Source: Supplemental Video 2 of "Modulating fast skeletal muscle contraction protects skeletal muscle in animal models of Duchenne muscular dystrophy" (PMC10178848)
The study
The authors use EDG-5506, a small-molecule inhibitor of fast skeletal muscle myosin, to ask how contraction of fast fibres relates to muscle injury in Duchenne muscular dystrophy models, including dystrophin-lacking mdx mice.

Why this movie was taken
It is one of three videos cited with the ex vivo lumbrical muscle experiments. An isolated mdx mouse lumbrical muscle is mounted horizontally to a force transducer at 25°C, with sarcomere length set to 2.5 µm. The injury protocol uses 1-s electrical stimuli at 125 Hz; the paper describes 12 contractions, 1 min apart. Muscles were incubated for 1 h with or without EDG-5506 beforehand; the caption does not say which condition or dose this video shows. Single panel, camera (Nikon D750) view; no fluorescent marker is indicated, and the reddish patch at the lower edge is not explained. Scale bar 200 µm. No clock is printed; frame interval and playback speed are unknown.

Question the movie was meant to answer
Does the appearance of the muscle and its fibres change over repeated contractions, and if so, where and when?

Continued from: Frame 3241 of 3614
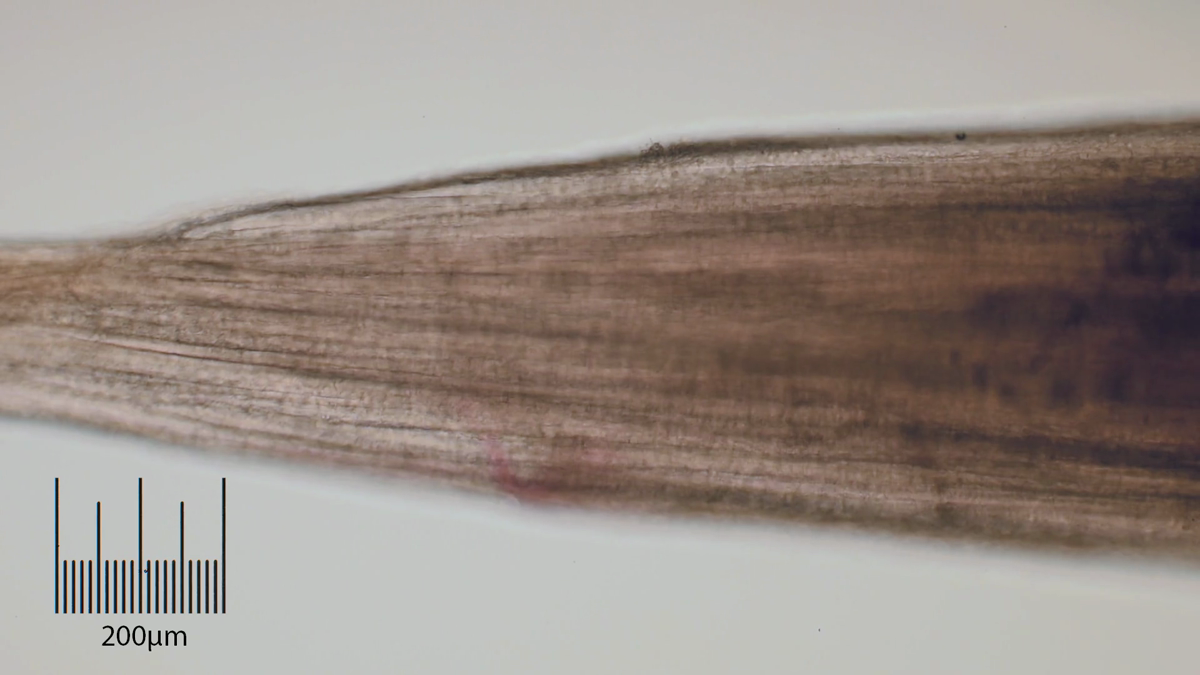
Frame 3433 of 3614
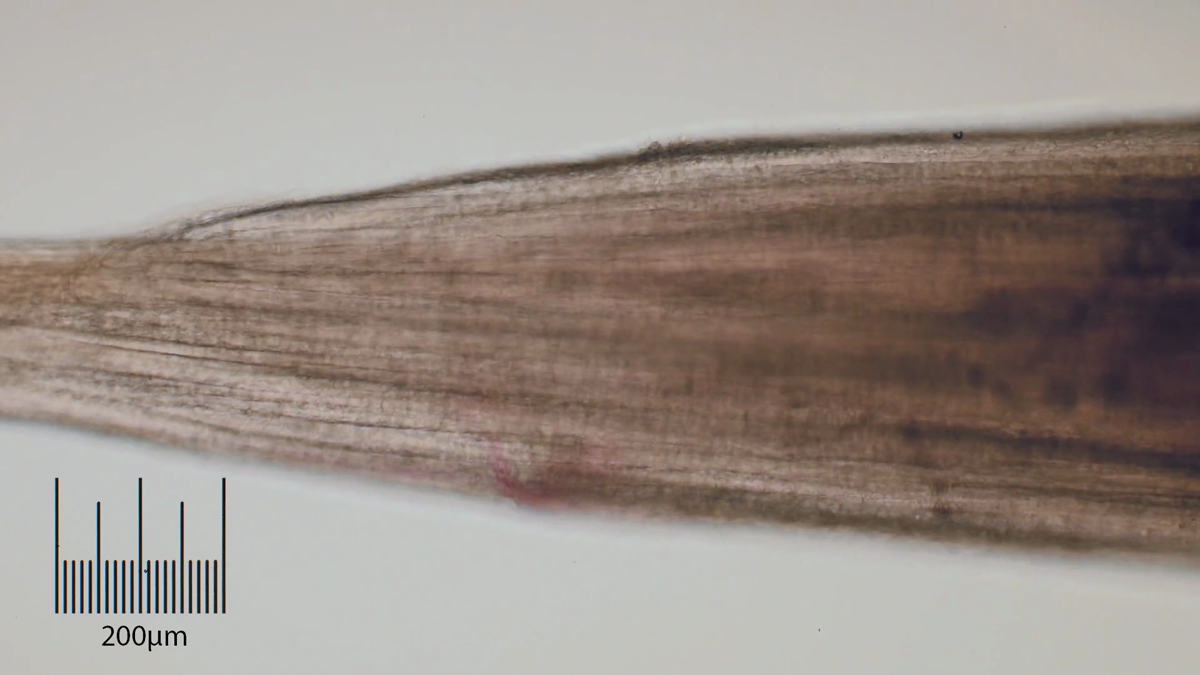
The muscle contracts twice, at about frame 3249, caught late with the lower margin about 5 µm out, and in full at frame 3424. At that peak the belly broadens by about 23 µm (under 5%) and the lower margin moves out by about 24 µm, against about 29 µm and 39 µm in the first tetanus. Most of the drop came early, when the muscle was still taking up slack, but a slow decline continued. Fibres may be losing some force, or repeated pulls may have stiffened or reseated the tissue; without the force trace these cannot be separated.

By frame 3433 the muscle has relaxed, with the dark speck on the upper margin still 2-3 µm nearer the tendon and fibre texture along the lower margin sharper, the usual early phase of recoil.

The dense deep spot from the fifteenth contraction persists, and no further one has clearly joined it. The opaque patch has not advanced, and superficial fibres run unbroken into the tendon without knots. With treatment unstated, the good preservation cannot be credited to myosin inhibition.

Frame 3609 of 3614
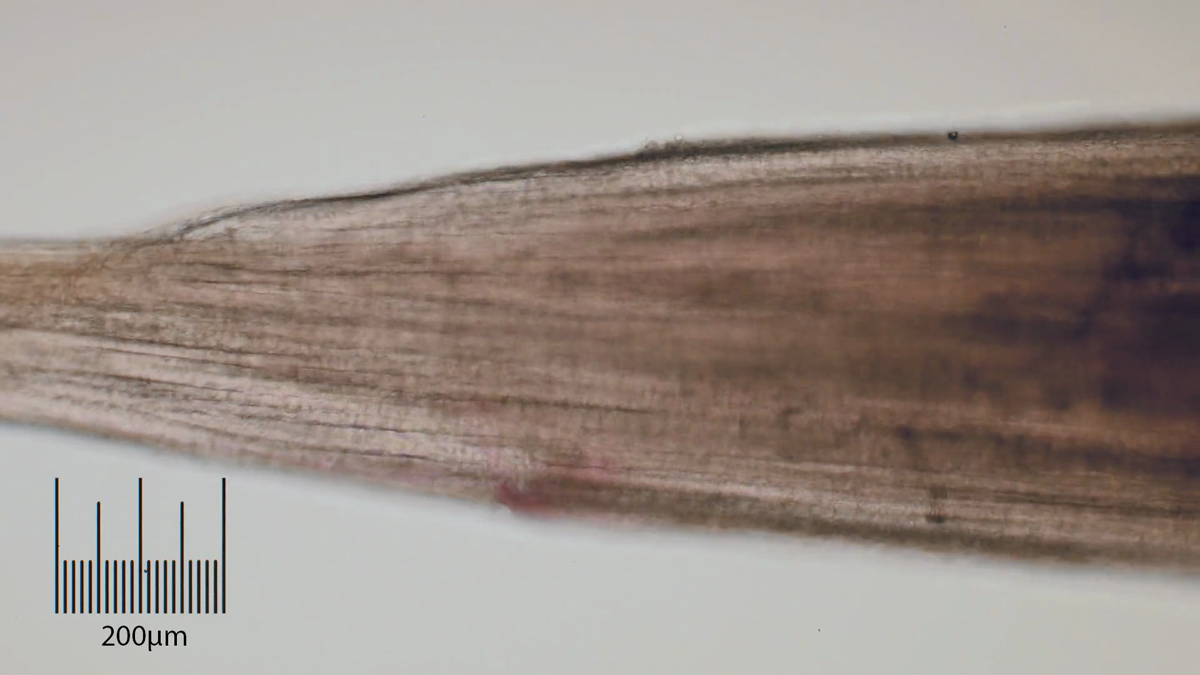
The muscle contracts for the twentieth time, after resting with fibres and deep spots in place until at least frame 3599. Frame 3606 catches it part-way through, probably relaxing: the lower margin is about 12 µm out, roughly half the movement of a full tetanus, and the belly is visibly thicker. At frame 3609 the fibre texture and a small cross-running structure near the lower margin are sharp because the belly is still lifted, and the landmarks on both margins lie some micrometres nearer the tendon. Similar offsets followed earlier tetani and were lost within the rest, so this is active tension giving way to recoil and not a new, shorter resting length.

After 20 stimuli the muscle still moves as a whole, although the full contractions seen late were somewhat smaller than the first. The superficial fibres run unbroken to the tendon, without a dense knot or retracted end. In the deep belly the spot that formed at the fifteenth contraction remains, the best candidate for local over-shortening here. Membrane leak, force and the belly beyond view remain untested.

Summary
In this mdx lumbrical, electrical stimulation should release calcium in each fibre so that fast myosin pulls on the tendons. Without dystrophin, that stress is known from other work to damage the membrane and can lead to local over-shortening.

The muscle contracts 20 times, about 180 frames apart, from frame 183 to frame 3606. In a full tetanus the belly near this end broadens by about 5-6%, its lower margin moves out by 24-39 µm, and the fibre ends are drawn roughly 15 µm from the tendon: fibres shorten against elastic tissue even though the ends are held. If an interval is one minute, a 1-s stimulus spans about three frames, which fits how briefly each contraction appears; the apparently small ones (frames 547, 729, 1268, 1807, 2528, 3067 and 3249) are probably tetani caught late.

After each contraction the tissue relaxes within a few frames and then creeps the last few micrometres back over tens of frames. The first contraction left a lasting sideways shift of about 5 µm. Full contractions became gradually smaller: belly broadening fell from about 29 µm (frame 183) to 26 µm (frame 904) and 23 µm (frame 3424).

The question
At the surface and near the tendon, fibre appearance hardly changes: fibres at rest (frames 1, 921, 1801, 2881, 3599) and in tetanus (frames 183, 1443, 3424) run straight and unbroken, without knots or retracted ends.

The deep belly does change. Small dark spots become distinct by about frame 897; a dense mass appears after the tenth contraction (frame 1814) and fades by frame 1968; and a fibre-sized dark spot appears around the fifteenth (frames 2689-2710) and stays to the end. These changes do not follow the margins, so focus alone explains them poorly, but at this depth they cannot be proved to be hypercontracted fibres.

The two companion movies show the same 20-contraction rhythm. In Supplemental Video 1, bright, boxy clots begin near the fifth contraction and spread through the fibres; in Supplemental Video 3, fibres keep their appearance. This muscle resembles Video 3 much more closely. The treatment of this muscle is unstated, so the preservation cannot be credited to EDG-5506. Force and membrane leak are not shown, nor is the belly beyond view, and the 20 contractions exceed the 12 described.

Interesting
1. The deep spot that formed around frame 2703 persisted through five more tetani, whereas the mass at frame 1814 faded within one rest. Deep fibres may over-shorten locally, at first reversibly. Confidence is low to moderate, because opacity and depth are confounded. Optical sectioning with a calcium or membrane-impermeant dye would test it.

2. Contractile movement declined by about a fifth without surface injury, largely over the first few tetani. Slack being taken up could explain the early part and fatigue or modest force loss the rest. Confidence is low; belly broadening in Video 3 also fell early and then stayed nearly level. The force trace and passive tension before each stimulus would separate these.

3. Recovery continued over tens of frames after the active thickening had gone, too slow for relaxation of fast fibres if an interval is one minute. Viscoelastic recoil of tendon and matrix is likely, with moderate confidence, since it followed every contraction. Recording passive stress relaxation at the same length, without stimulation, would test it.

